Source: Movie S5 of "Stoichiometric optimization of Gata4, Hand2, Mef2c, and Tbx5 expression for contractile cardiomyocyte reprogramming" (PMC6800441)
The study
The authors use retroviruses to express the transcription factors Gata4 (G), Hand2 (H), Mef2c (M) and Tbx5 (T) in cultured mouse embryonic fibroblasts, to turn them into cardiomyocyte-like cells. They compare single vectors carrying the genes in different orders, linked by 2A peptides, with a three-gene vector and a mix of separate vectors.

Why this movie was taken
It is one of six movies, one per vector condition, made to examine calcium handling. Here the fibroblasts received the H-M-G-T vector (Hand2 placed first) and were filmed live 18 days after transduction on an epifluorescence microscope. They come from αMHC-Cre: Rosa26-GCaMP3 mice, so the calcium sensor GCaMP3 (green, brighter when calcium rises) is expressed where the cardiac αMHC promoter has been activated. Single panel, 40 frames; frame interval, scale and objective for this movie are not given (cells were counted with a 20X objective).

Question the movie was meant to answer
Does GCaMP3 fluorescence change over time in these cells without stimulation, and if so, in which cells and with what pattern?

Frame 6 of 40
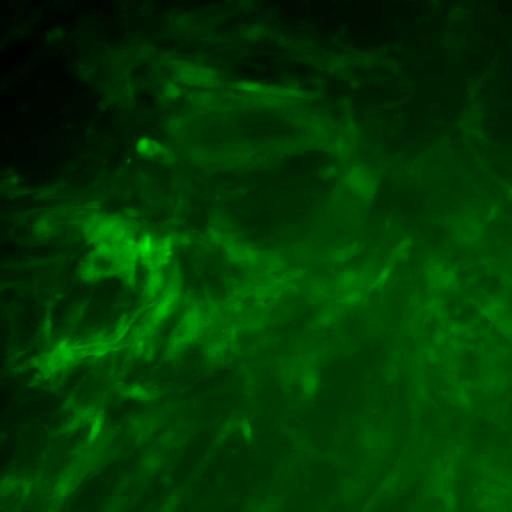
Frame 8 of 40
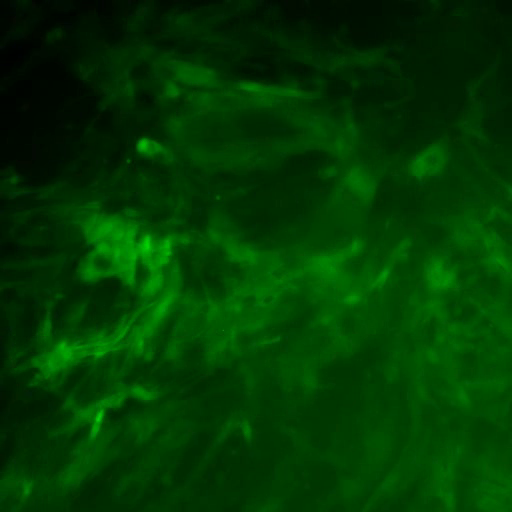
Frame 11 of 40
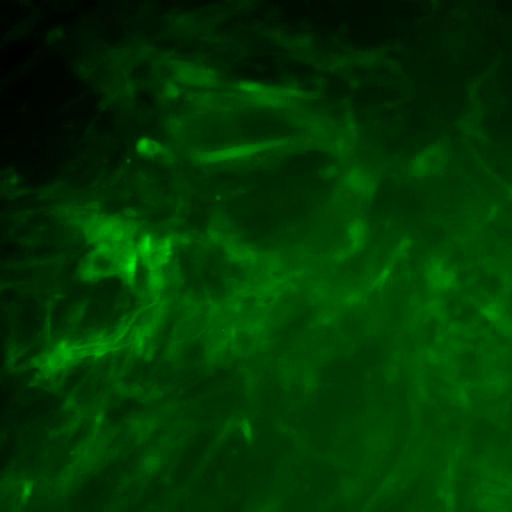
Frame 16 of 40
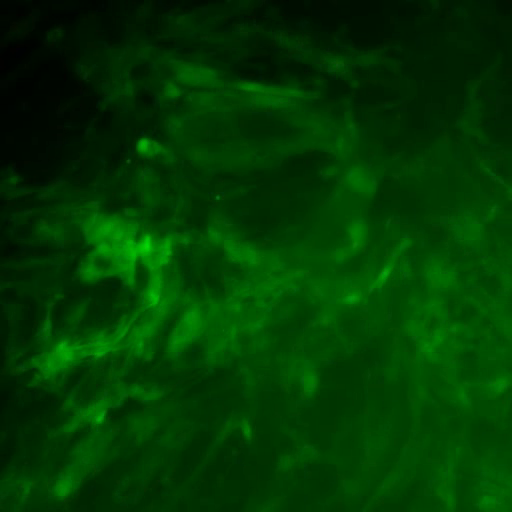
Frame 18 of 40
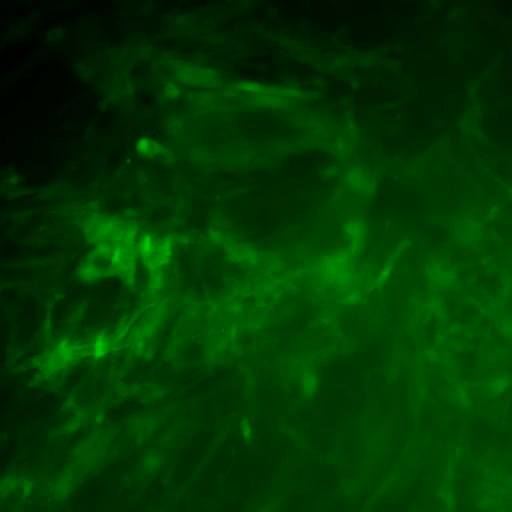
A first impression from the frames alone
Local calcium plateaus that end just after a larger transient, like a reset. Frames: the angular patch is dim at 1 and raised from 2 through 25. At 26 signal fills the adjoining process, and by 27 both have collapsed, followed by gradual recovery. Separately, the hook-shaped process stays raised from about 9 to 19, far longer than the central cell's brief event at 7. The central cell fires again at 17 to 18 and the hook is gone by 21. After the central event at 33 the process shows only brief signal. This differs from the notes' repeated simple wave: the process holds a plateau that a later transient seems to terminate. Inference: a larger release could empty stores, inactivate channels or activate extrusion, switching a locally elevated compartment back to rest. Two such terminations are few, and overlapping cells could mimic compartments.

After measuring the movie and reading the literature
Local calcium plateaus that end near a wave
In one culture of fibroblasts being turned into heart-like cells, two small regions stayed bright with calcium for many frames and went dark within two frames of a calcium wave reaching them, but two cases do not show that the wave switched them off.

What is missing comes first. Whether plateau and wave share one cell, and whether the wave causes the ending, cannot be tested in this movie. The one timing test available is positive only when the two prompting cases are included (p = 0.014, 10 plateaus); without them p = 0.07, and in the other movies alone p = 0.10.

The observation itself is sound. Most active cells in this H-M-G-T field flash for one to a few frames. Two regions behave differently.

The angular patch rises over frames 1-3, stays at 93 +/- 2 counts through 25 and drops to 59 at 27. At 26 the adjoining process jumps from 73 to 99, in one continuous C-shaped footprint from patch to central area. The earliest rise, at 25, is beside the process while the patch is unchanged; order along the process is not resolved. The patch then refills over six frames.

The hook lights as a central-cell event at 7 spreads into it at 8-10 and halts at a fixed edge. It holds 114.5 +/- 1.1 against a rest of 66. The central cell fires again at 17-19, and the hook is at rest by 20. An event at 33 gives only two frames of signal. So one wave switched the hook on and the next was followed by switching off. The transients are not clearly larger than the plateaus at the same place.

Drift, saturation and stale compression blocks do not explain this.

In all, about 4 of 10 detected plateaus end with a nearby transient: these two, one in S4 (raised to 23, bright spot at 23, collapse at 24) and a weak blocky one in S3. Several others end without one, including one in S1. Some contain comparable transients that did not end them, including the S4 case, though there the earlier signals were field-wide. A general reset rule is not supported.

The account I keep, for these two regions only, is a compartment or coupled small cell left refractory or depleted by an invading wave. Overlapping independent cells are equally likely, and for the patch a stalled wave that moves on is a real rival.

The paper counts flashing cells and shows no traces. The nearest work opened is on bistable cardiac voltage, pinned fronts and store depletion. I found no report of this motif in reprogrammed fibroblasts, but ten searches do not prove absence. A membrane marker with voltage or store imaging, and waves triggered during plateaus, would decide it.

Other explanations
1. Coincidence between independent overlapping cells in a thick epifluorescence layer (about 0.35). For: no membrane marker; many cells flash; out-of-sample timing p = 0.07-0.10. Against: continuous spread from cell to hook at 8-10 and 18, continuous footprint at 26; the only large event around the patch falls on its collapse (8% of windows).

2. The plateau is a stalled wave that finally moves on (about 0.2). For: patch brightness falls as the process peaks; the patch edge extends slightly at 23-25; direction along the process is unresolved. Against: the earliest rise is to the side at 25 while the patch is unchanged; the hook vanishes rather than moving on.

3. Contraction or focus shift (about 0.08). For: such cultures beat. Against: no whole-frame drift; the patch refills in place; moved material would persist, yet patch and process are both dark at 27 (integrated excess 58735 to 3128). Local out-of-plane motion is not excluded.

4. Codec or display artefact (about 0.02). Against: persistence through keyframe-like refreshes. It remains a caution for the rectangular S3 plateau.

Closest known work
Nearest: PMC7909657 (opened), cardiac cells that fail to repolarise ('bistable') with ultra-long action potentials in rabbit myocytes and a tissue model. Same: prolonged elevated state in excitable cells coupled to neighbours. Differs: voltage in whole cells; the passages read show no local calcium domain and no wave ending a plateau.

PMC5746273 (opened): theory of fronts pinning in cell protrusions. Same: stationary edge of an elevated domain. Differs: theory, no calcium data here, no second-wave reset in the passages read.

PMC3567057 (opened): store depletion waves in smooth muscle with refilling, and arrest at the nuclear envelope. Differs: agonist-driven, store sensor.

PMC7253181 (opened): partial store depletion ends puffs in HEK cells during a global signal. Differs: puffs, IP3-driven.

PMC3364945 (opened): model of IP3-receptor release termination.

PMC3935923 (opened): flashing troponin-T GCaMP in reprogrammed MEFs used as a count.

Left as new: a standing local calcium plateau in a reprogrammed culture that ends as a later wave arrives, seen twice, cause untested.

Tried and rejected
Drift, saturation and frame-wide brightness change: do not explain it. Stale compression blocks: rejected for hook and patch. Run-length map across movies: rejected because S4 and S6 drift in brightness; replaced by a locally normalised box search, which recovers both visible S5 plateaus but was checked by montage only in S3, S4 and S1. General rule 'plateaus end with a local transient': not supported. S5 (386,499) has an 8% window value, but its transient is 4 counts and its trace a slow bell, so it is not counted. 'A central event always resets, or always switches on, the hook': rejected; 7 switches it on, 18 off, 33 gives two frames. 'Wave climbs the process from below': my earlier reading, narrowed, as the order within the process is unresolved. Random-time null in a check assumes ends are equally likely at any frame and is approximate.

